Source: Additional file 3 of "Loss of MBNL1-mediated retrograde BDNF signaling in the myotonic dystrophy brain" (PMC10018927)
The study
The authors study myotonic dystrophy type 1, in which expanded CUG-repeat RNA sequesters the RNA-binding protein MBNL1. They use cultured hippocampal neurons, a mouse model and human postmortem brain to ask how cytoplasmic MBNL1 relates to BDNF-TrkB signalling and to transport by the dynein motor complex.

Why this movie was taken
To compare DYNLL2, a light chain of cytoplasmic dynein, with and without MBNL1. Cultured hippocampal neurons (from rat embryos, per the methods) express DYNLL2-mCherry, shown in greyscale as bright signal. Top panel, labelled "control": control shRNA vector (pLKO). Bottom panel, labelled "shMBNL1": Mbnl1 shRNA knockdown. The methods give transfection at 4 days in culture, confocal imaging one day later, and BDNF treatment for 30 min before recording. The printed clock runs from 00:00 to 08:00, apparently min:s, over 97 frames (about 5 s per frame; the methods state 2.5 s for 20 min). No scale bar is visible, and the panels do not label axon, soma or direction of transport.

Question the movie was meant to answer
Does the movement of DYNLL2-mCherry along neuronal processes depend on MBNL1, and if so, how?

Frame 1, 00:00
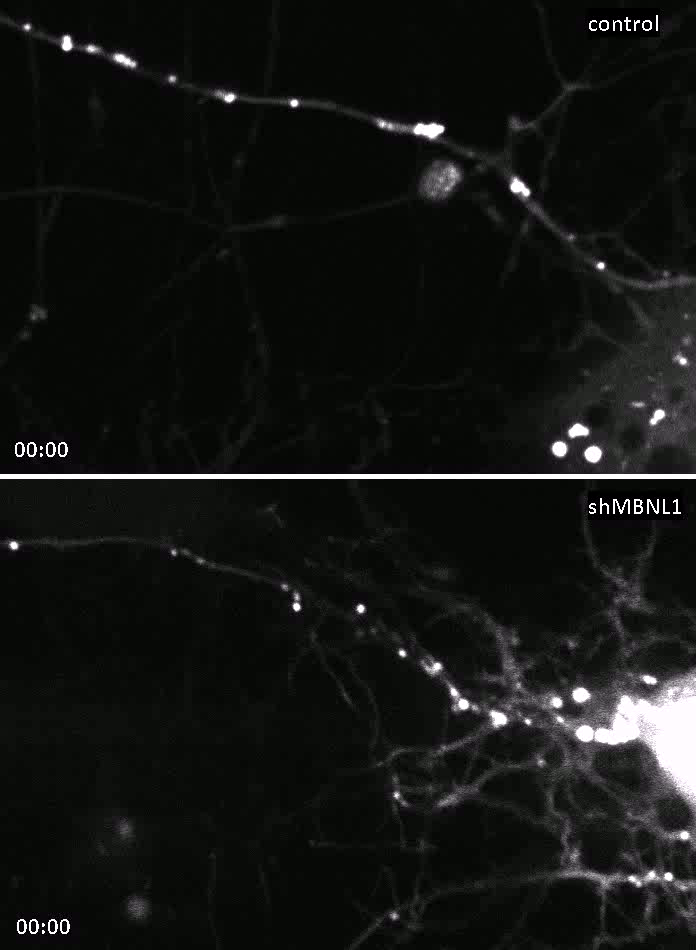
These hippocampal neurons move cargo along microtubules in their long processes. In axons, microtubule plus ends point away from the soma, so dynein, a minus-end motor, hauls cargo such as BDNF-activated TrkB endosomes back toward the cell body, while kinesins carry material outward, including dynein itself (PMC4893161). DYNLL2 is a small dimeric light chain of the LC8 family that binds the dynein intermediate chain. LC8 chains also have over 100 other partners (PMC9481538), so a DYNLL2-mCherry spot need not be an active dynein motor. MBNL1 is best known as a splicing regulator but also has cytoplasmic roles; the experiment asks whether losing it changes how these spots travel after BDNF.

At the start, both neurons concentrate DYNLL2 into discrete puncta, probably on vesicles or in motor-cargo clusters, over a fainter soluble pool that fills the neurites. The control neuron has single puncta and larger clusters strung along one long, probably axonal, process. This process skirts what appears to be its soma and leaves the field before visibly joining it, so which way is somaward is an inference. The knockdown neuron also has puncta far out along a thin process, but many crowd near its intensely bright soma. So DYNLL2 still enters neurites after knockdown. That crowding could reflect higher expression or a different view rather than altered transport; one frame cannot show motion.

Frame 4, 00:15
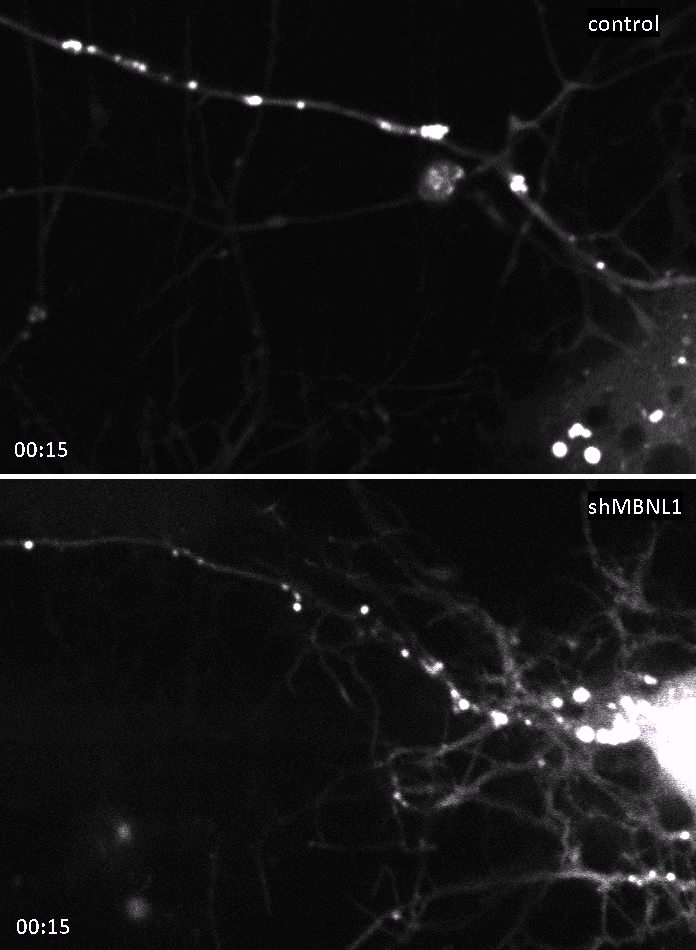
The control neuron is already carrying several DYNLL2 cargoes along its process toward the presumed soma. On the distal stretch, the outermost small punctum catches the bright one ahead of it; farther in, two puncta run inward, the larger closing on its smaller neighbour, which itself creeps the same way. One punctum among them and the one nearest the soma hold position, which rules out whole-field drift. If this process is an axon of that soma, the movement is retrograde and fits dynein pulling toward microtubule minus ends; cargoes that pause could be tethered or opposed by kinesin. The large clusters barely advance, but their outlines shift, perhaps as several crowded organelles rearrange.

The knockdown neuron still moves cargo too: its most distal punctum travels somawards, and one closer in creeps slightly the same way. Most others stay put, including those crowded near the soma. Knockdown has therefore not abolished movement, but 15 seconds and unknown scales cannot establish a difference in speed or mobile fraction.

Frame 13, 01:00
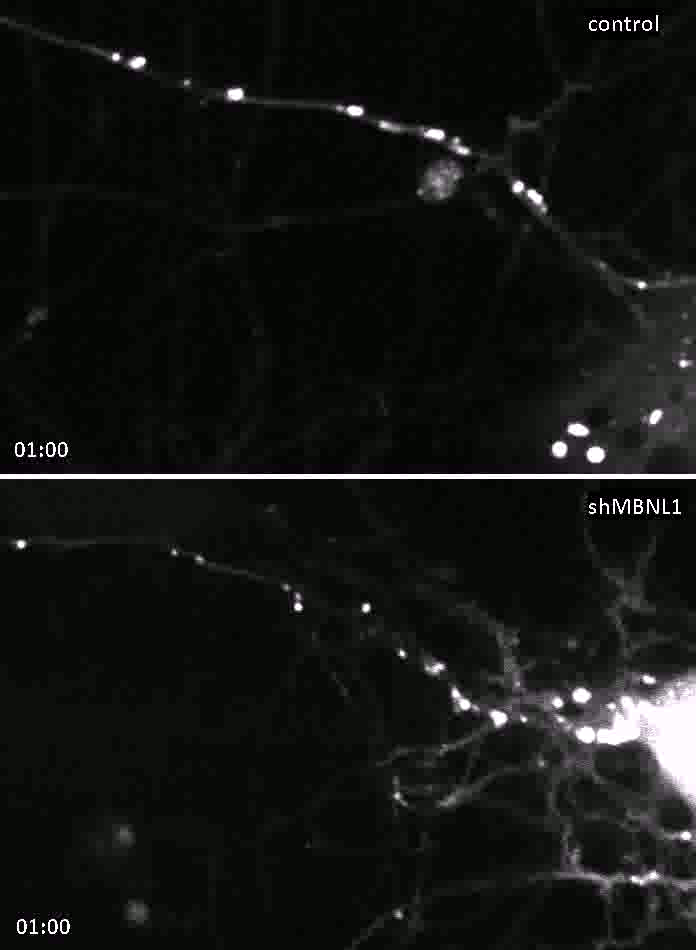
The control neuron is running a sustained somaward flow of DYNLL2 cargo. One large punctum catches the smaller one ahead by about 00:40, and they travel on as one until a dim piece drops off behind by 00:55. Farther out, puncta leave a distal cluster and join a smaller punctum by 00:25; the large punctum they build moves on, then stalls from about 00:50. The two big stalled clusters near the branch stretch and release pieces on their soma side while part of each stays behind, supporting the idea that they are crowded, separable organelles. The punctum nearest the soma, earlier stationary, now advances in steps, with pauses between. Fast runs broken by stalls suit dynein working against tethers or opposing motors, probably on endosomes or lysosomes.

In the knockdown neuron, most puncta barely shift. The most distal one reverses its earlier somaward movement, slipping outward and then jittering, so it can still move but makes no net progress toward the soma. Weaker dynein engagement, stronger kinesin pull or anchoring could each explain this. The contrast fits a role for MBNL1 in transport, but it comes from one neuron per condition.

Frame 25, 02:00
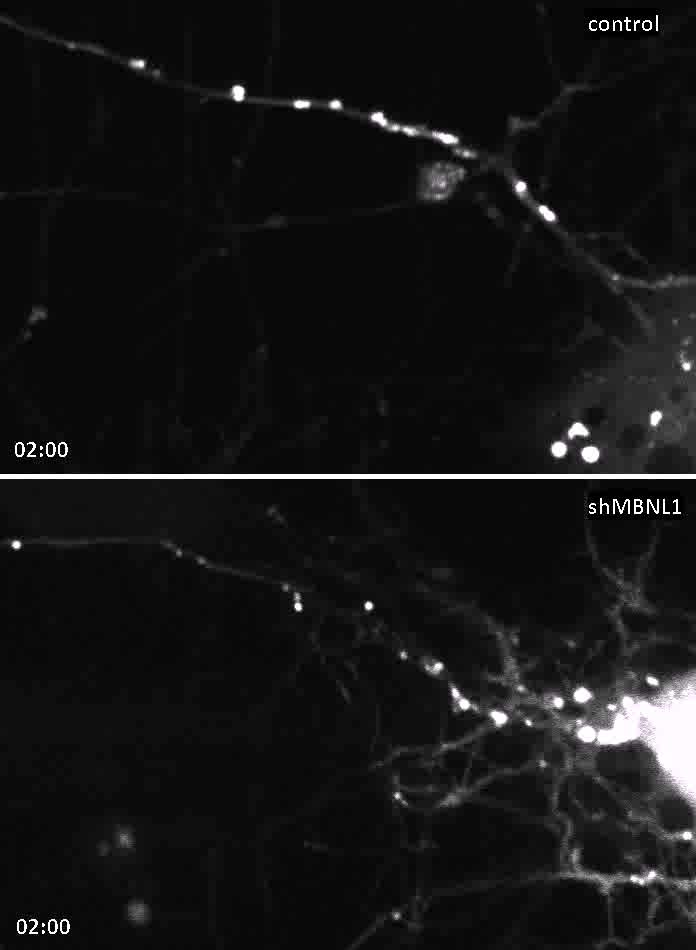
The control neuron keeps feeding DYNLL2 cargo toward the presumed soma, but in relays. The large distal punctum now holds its place while smaller puncta emerge on its soma side. The first runs up behind the next cluster within about 20 seconds and then stalls, and another is on its way at the end. They may split off the stalled punctum or pass through it from farther out. The cluster ahead creeps steadily until it abuts the patch between the clusters. Past the branch, one punctum jumps forward and then slows to a creep while its neighbour stays fixed. The punctum nearest the soma leaves the visible stretch of process. Fast runs, slow creep and stalls side by side suggest that local crowding or tethering, along with motor activity, sets the pace, though this movie cannot separate them.

In the knockdown neuron, the most distal punctum shifts somaward and then slips back outward, ending slightly farther out, and the rest hold position. Such back-and-forth motion fits opposed motors or a loose tether, with dynein failing to sustain a run.

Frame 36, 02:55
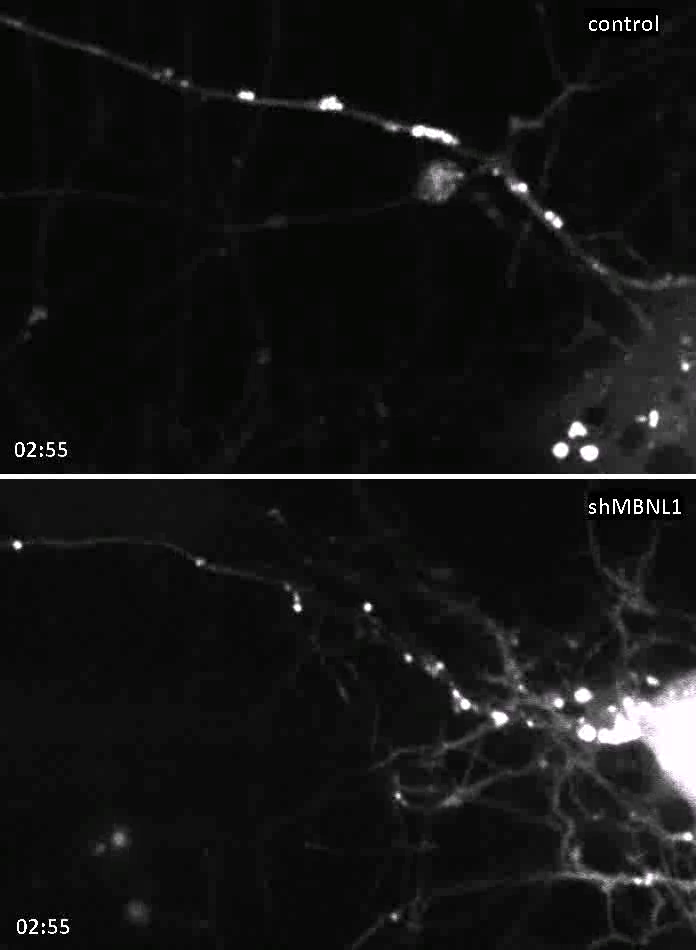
The control neuron keeps pushing DYNLL2 cargo somaward by handing it from one holding point to the next. The punctum that was on its way at 02:00 reaches the stalled one ahead within about 10 seconds. The next cluster waits about 20 seconds, then advances until it packs against the cluster ahead, leaving a faint remnant. The large distal punctum looks double around 02:30; a small piece then leaves on its soma side, which favours splitting over cargo passing through. The cluster behind it loosens and shifts inward as three dim puncta. A small punctum runs into the branch and slows to a creep there, perhaps because tracks rearrange at the junction. Not all traffic is inward: on the outermost stretch, a dim punctum drifts outward between about 02:05 and 02:45, probably with kinesin.

In the knockdown neuron, the most distal punctum makes another somaward excursion around 02:45 and is back by 02:55. A dim punctum apparently joins its somaward neighbour, and most others hold. Between about 02:15 and 02:25 a small punctum flashes at successively more distal points on the thin process, apparently one rapid outward run. Fast transport therefore remains possible here, while inward runs stay short.

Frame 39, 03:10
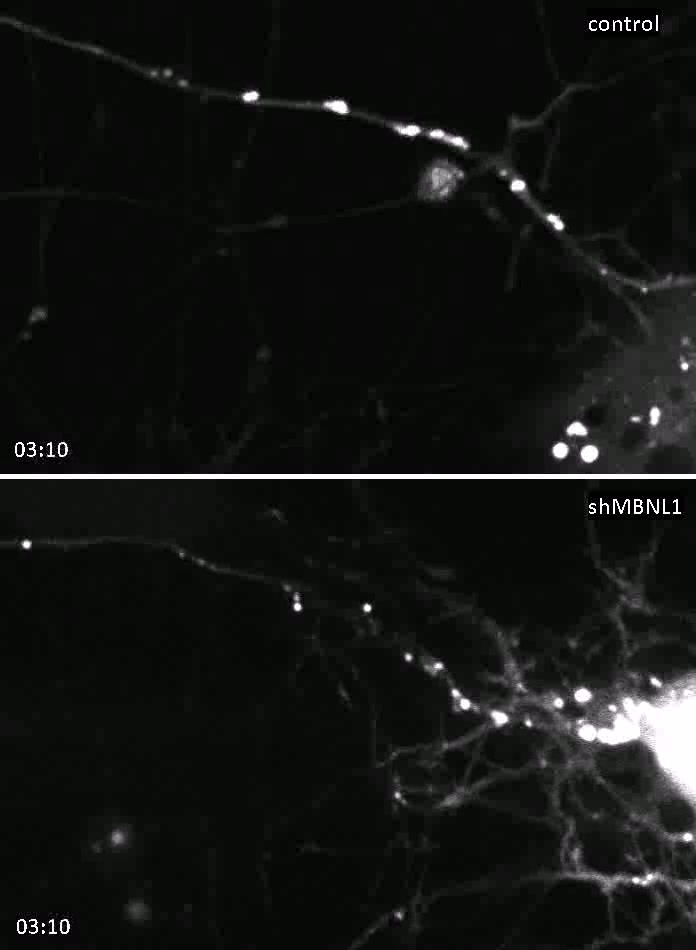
The control neuron continues its slow somaward traffic while its cargo regroups. The small punctum stalled at the branch edges past it, so the junction delays cargo without trapping it. Nearer the soma, a dim punctum appears by 03:00 and runs quickly ahead of a neighbour that barely moves, probably because the two engage motors independently. The packed cluster pulls apart: its front creeps forward, while a bright punctum sits farther back at 03:10. The trailing remnant may have advanced to meet a rear member slipping outward, so even here cargo may briefly backtrack. The next cluster also creeps somaward.

In the knockdown neuron, the second punctum along the thin process dims and resolves into at least two; one travels outward for about 10 seconds before stopping. The most distal punctum holds, then steps somaward. Outward-directed motors, probably kinesin if this is an axon, therefore remain able to move DYNLL2 cargo. Most other puncta stay fixed, consistent with poorly sustained inward transport or anchoring rather than complete motor failure.

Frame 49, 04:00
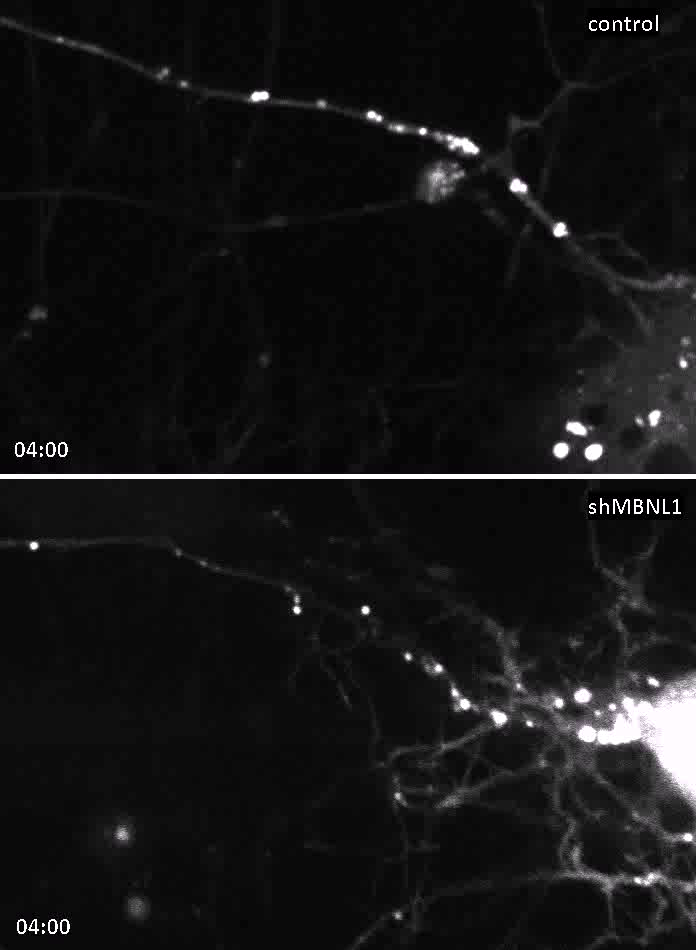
The control neuron shows that the stalled DYNLL2 cluster behind its branch queue is several cargoes able to move separately. From 03:15 small pieces run off its soma side, and by 03:45 its bulk stretches apart and advances, while a dim remnant stays near the original rear edge or slips slightly outward. The larger group ahead barely advances until about 03:45, then creeps up to the branch and loosens into several puncta by 04:00. Beyond the branch, the small punctum catches its stationary neighbour and stops there. The next punctum becomes double around 03:35, then compacts a little closer to the soma, as if the front moved first and the rear caught up. Local tethers or uneven motor engagement probably make cargo queue; inchworm-like tugging could also reflect a stretched organelle.

In the knockdown neuron, the most distal punctum takes one short somaward step by 03:20, then holds for 40 seconds without slipping back. Almost everything else stays fixed. Inward steps therefore still occur, and this pause looks more like anchoring or motor inactivity than visible outward pull.

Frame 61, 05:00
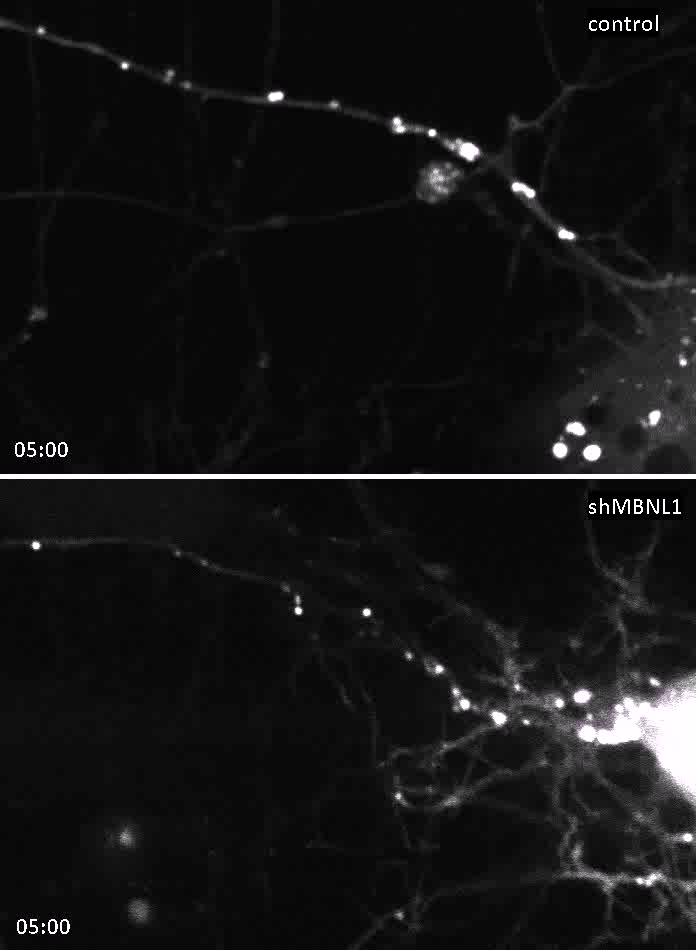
The control neuron is still receiving fresh DYNLL2 cargo from farther out along its process. A bright punctum enters the visible distal stretch at about 04:20, overtakes a dim slow punctum by 04:35, and a second enters at about 04:50. Both make net somaward progress in uneven steps, alternating longer jumps with five-second intervals of almost none, so motors probably engage and pause repeatedly even on open track. Long-range inward transport therefore coexists with the queue near the branch. There, the trailing pair catches the puncta ahead around 04:30, and one then breaks free, runs forward by 04:50 and slips back slightly. The two left behind lie side by side, probably on different microtubules. The leading cluster compacts but hardly advances, pointing to a local obstacle or crowding. Beyond the branch, both cargoes stretch out with their fronts leading, and the one nearest the soma steps forward around 04:40.

In the knockdown neuron, essentially nothing moves: the distal punctum's tiny shift is no larger than that of the free-lying bodies nearby. No new cargo enters its visible process either, consistent with fewer sustained inward runs, though one minute in one neuron cannot identify the cause.

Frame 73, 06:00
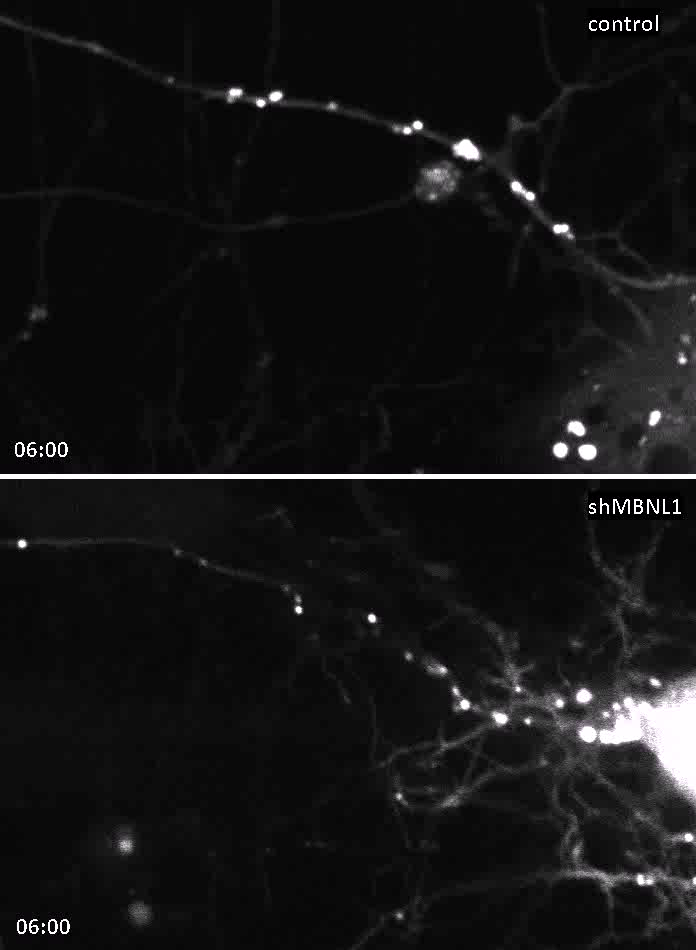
The control neuron keeps delivering DYNLL2 cargo from its distal process, but much of it now queues before reaching the branch. The first recent arrival catches a dim group by about 05:10 and pauses there. From about 05:40, puncta leave that group and move inward until they bunch just behind the large distal punctum, which never moves. The second arrival follows but cannot be told apart from the group by 06:00. Closer in, one punctum merges into the cluster at the branch by 05:20, and the pair behind it jostles. Beyond the branch, one stretched cargo resolves into two puncta, while most of the cargo nearest the soma slips slightly outward. Local anchors or opposing motors therefore probably limit delivery even with inward transport active.

In the knockdown neuron, the most distal punctum holds until 05:40, then moves outward. Its bright neighbour closer in steps somaward by 05:20, slips back, and edges forward again. Motors still act on both, but neither sustains an inward run, which argues against simple permanent anchoring.

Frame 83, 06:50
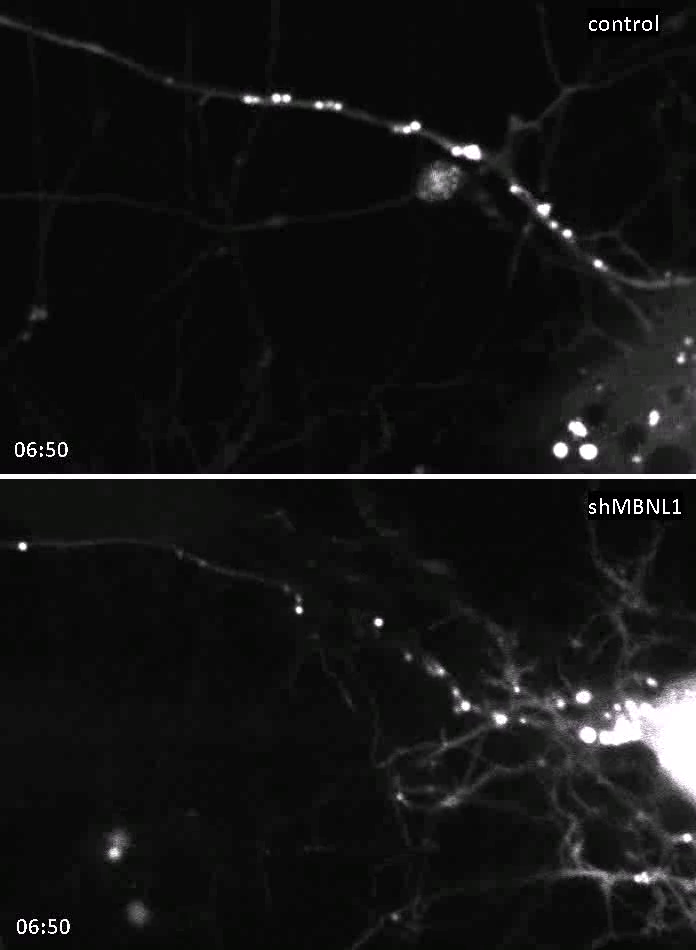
The control neuron's queue on both sides of the branch is partly releasing, and freed DYNLL2 cargo moves somaward. On the distal stretch, a small punctum passes alongside the large stalled one by 06:05, probably on a separate track, pauses, and reaches the dim stationary punctum ahead by about 06:35; a second follows by 06:40, and the trailing group advances. So a stalled cargo does not simply block the process. The branch cluster stretches but its front gains little, though a dim punctum leaves it by 06:05 and crosses the junction to the cargo beyond by 06:15. That pair then resolves into several puncta; most spread forward, though the nearest follower could be a piece the leader left behind. The leading cargo edges forward, waits from about 06:25 to 06:40, then covers a longer stretch by 06:50. Cargo probably detaches piecemeal as dynein engages or tethers release, so a stall need not mean lost motors.

In the knockdown neuron, the most distal punctum edges outward, moves somaward by 06:40, then returns by 06:50, with no net gain. Its bright neighbour creeps somaward while others hold. That slow inward progress shows some dynein-like transport persists, weakening any reading of complete inward failure.

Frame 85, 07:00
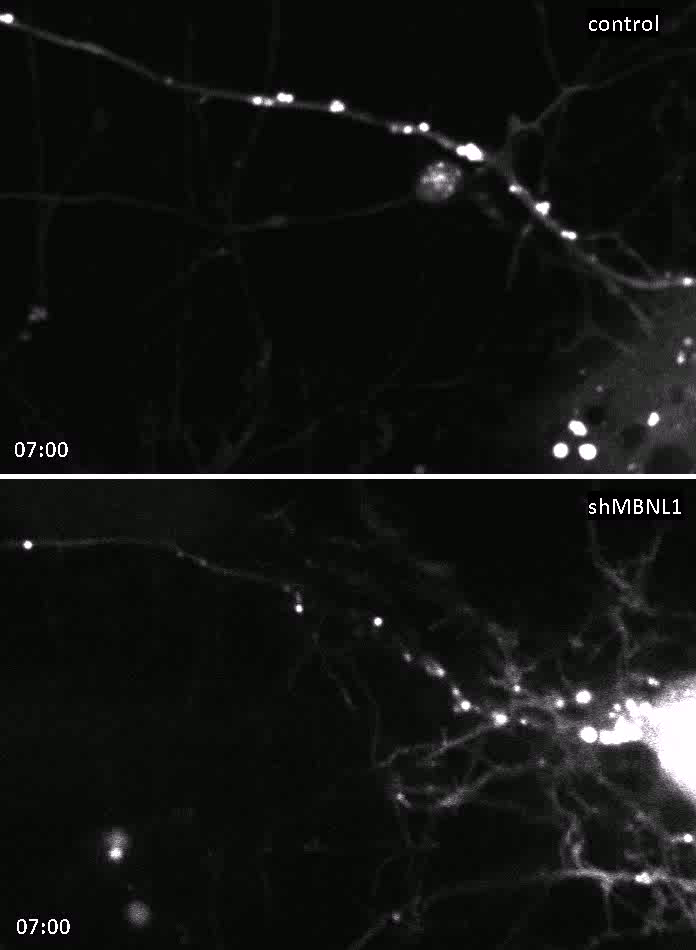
The control neuron turns one release into a sustained run: the leading DYNLL2 cargo leaves its followers and travels quickly through both five-second steps, reaching the edge of the visible process beside the presumed soma. That continuity suggests its motors stayed engaged once free of local resistance. Behind it, a trailing punctum closes on its stalled neighbour by 06:55, and the pair then creeps. The three puncta farther out also bunch because the rear ones catch up while the front stays put, and the rear of the branch cluster does the same by 07:00. Between these groups, a front punctum pulls ahead of its neighbours. The queue thus loses cargo at its front and packs from behind, while a new punctum appears at the distal end but hardly advances.

In the knockdown neuron, the most distal punctum holds until 06:55, then takes a short somaward step; its bright neighbour and most others hold. Inward motor activity persists, but this single step does not yet show a sustained run.

